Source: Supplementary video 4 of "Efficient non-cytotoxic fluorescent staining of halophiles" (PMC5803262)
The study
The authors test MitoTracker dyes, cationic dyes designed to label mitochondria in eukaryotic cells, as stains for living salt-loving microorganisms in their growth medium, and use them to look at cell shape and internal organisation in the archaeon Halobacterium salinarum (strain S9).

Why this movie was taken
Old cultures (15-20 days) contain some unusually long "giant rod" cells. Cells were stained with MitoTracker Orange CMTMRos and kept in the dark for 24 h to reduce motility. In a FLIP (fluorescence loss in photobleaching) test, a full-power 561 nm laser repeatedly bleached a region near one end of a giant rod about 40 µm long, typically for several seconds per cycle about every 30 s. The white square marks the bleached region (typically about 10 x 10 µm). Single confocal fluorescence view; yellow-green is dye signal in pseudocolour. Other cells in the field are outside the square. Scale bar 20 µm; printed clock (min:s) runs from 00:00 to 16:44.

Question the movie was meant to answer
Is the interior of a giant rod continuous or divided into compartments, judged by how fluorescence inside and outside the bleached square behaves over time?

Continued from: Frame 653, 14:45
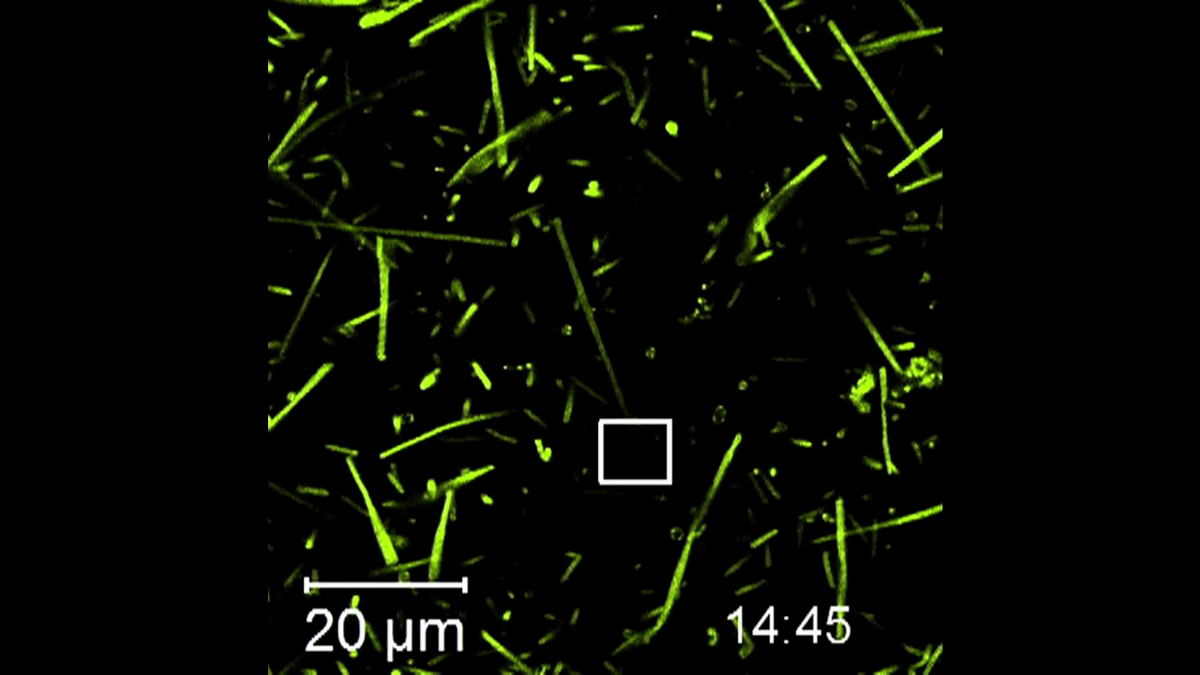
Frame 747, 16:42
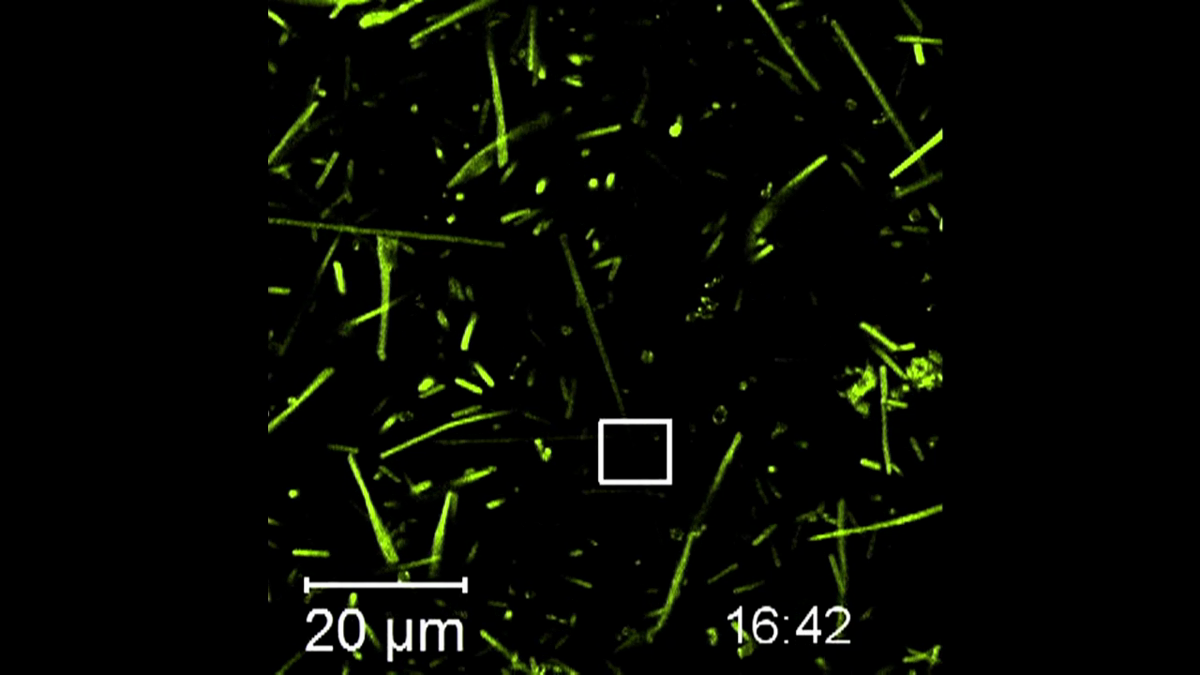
The giant rod slides lengthwise again, by about 2 µm between 15:01 and 15:20, drawing its far pole closer to the square. The pole stays sharp as it moves past stationary neighbours, so the shorter visible arm reflects cell movement rather than a tip tilting out of the plane, and another piece of arm has probably passed into the bleached region.

The arm dims further but stays one unbroken line to the edge of the square, with no bright segment preserved anywhere along it. Not all of this loss can be put down to the bleached end, because unbleached long rods also fade from about 15:20, including the whole of the one across the square; focus or slow imaging bleach probably contributes. Refilling is still faintly visible by 15:04 but afterwards falls to the limit of detection, as expected for a very dim arm.

The thin rod reaching the square from the side comes and goes, and is faint along most of its length by 16:30-16:42, so it remains ambiguous.

Taken together, repeated refilling and arm-wide draining favour a largely continuous interior over sealed compartments, although a porous partition could still escape this test.

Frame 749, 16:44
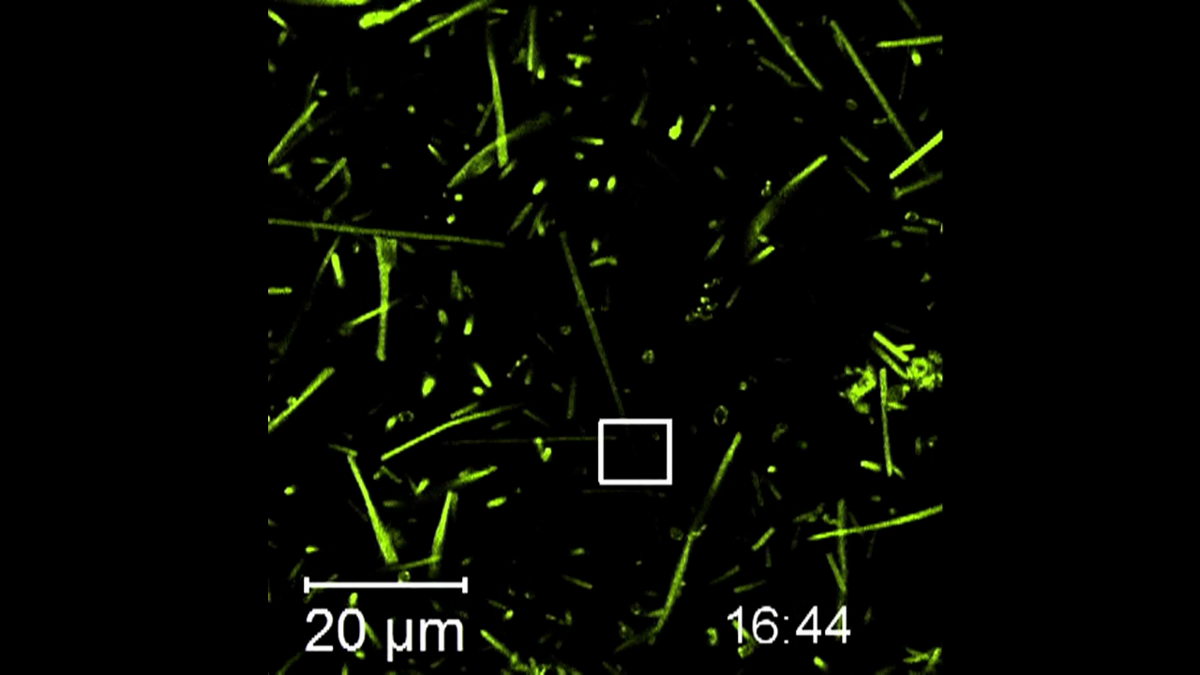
The giant rod shows no visible further drain in these last two seconds, too short a time to add to the test; at most the faintest trace lies inside the square, as late in earlier rounds. Its arm ends the movie as one dim, unbroken line from the far pole to the square, with no bright segment preserved, so the case for a largely continuous interior stands. How much of the dye that remains is bound, and how much is only slow to move, cannot be told from these frames.

Short rods nearby pivot, shift and change apparent length, while the long cells hold their positions. Small cells are probably turned more easily by Brownian motion, with some residual swimming possible despite the dark treatment.

The thin rod from the side becomes clearer up to and just inside the square's edge, so its faintness at 16:42 was at least partly focal. That trace could reflect dye entering from its own unbleached part, but cannot be counted as refilling of the giant rod.

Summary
The giant rod, about 41 µm long, is one elongated *Halobacterium salinarum* cell. Its inside-negative membrane potential probably loaded the cationic dye, part of which then bound protein. At 00:00 it is stained from end to end. The first bleach, between 00:18 and 00:34, emptied the segment inside the square. Signal then grew back from the arm as a lengthening streak by 00:51, was lost by 01:08, and returned and vanished in rounds of about 34 s, as expected if mobile dye diffuses in and is bleached.

The arm dimmed along its length by 03:05, most strongly beside the square, and kept draining. The streak weakened with the arm that feeds it but came back in nearly every round until about 15:04. Twice the rod slid lengthwise toward the square, by nearly 3 µm around 08:42-09:10 and about 2 µm around 15:01-15:20, probably carrying fresh arm into the bleached region. Abrupt dimming at 06:18, 09:23, 10:54 and 12:32 was largely focal, since unbleached cells at other depths brightened at the same moments. At 16:44 the arm is one dim, unbroken line.

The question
The interior appears largely continuous; the movie answers the question partly, but in a clear direction. Two results support this: refilling of the bleached segment round after round, and dimming out to the far pole without a bright segment being spared. By 05:23 the far arm had lost at least 30% of its displayed signal and the stretch near the square over 60%, against roughly 10% in an unbleached rod whose signal was not saturated. Sealed septa should have left a lasting bright compartment behind a sharp step.

The limits are weak refilling, focal shifts, possible stray bleaching light, late fading of neighbours (about 40% in that same rod by the end) and the two slides, which moved dye mechanically. Most bright neighbours, and the giant rod itself at first, are saturated, so small early losses are hidden. A porous or incomplete septum would still pass dye, and one cell cannot represent all giant rods.

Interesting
Slow draining. The arm stays graded toward the square for most of the movie. If display brightness is roughly linear, simple diffusion at very roughly 0.3-1 µm²/s gives about this fall and refill, below the 3-14 µm²/s reported for GFP in *E. coli* cytoplasm (PMC3182251). Repeated binding, or movement along the envelope rather than through cytoplasm, could cause this. The pattern is fairly certain, the cause is not. Bleaching a freely diffusing fluorescent protein and a membrane dye in the same cell would separate these routes.

A sliding giant cell. Its pole moved about 6 µm in all, mostly in two bursts, while other long cells held still. Weak archaellar motility or pushing by neighbours are guesses. Imaging labelled archaella would test this.

Hollow-looking cells. Ring-shaped profiles lie near the square from 00:00 to the end, so bleaching did not make them. They could be rounded, damaged cells stained mainly at the envelope, or gas vesicles could exclude dye. Confidence is low. Z-stacks with a viability dye and phase contrast would test this.

A pale, thin long rod. The rod reaching the square from the side is faint at 00:00, yet its end near the square becomes bright at moments between 01:57 and 03:02. Its paleness is therefore largely focal, though later dye loss to the square is possible. Z-stacks before and after bleaching could decide.

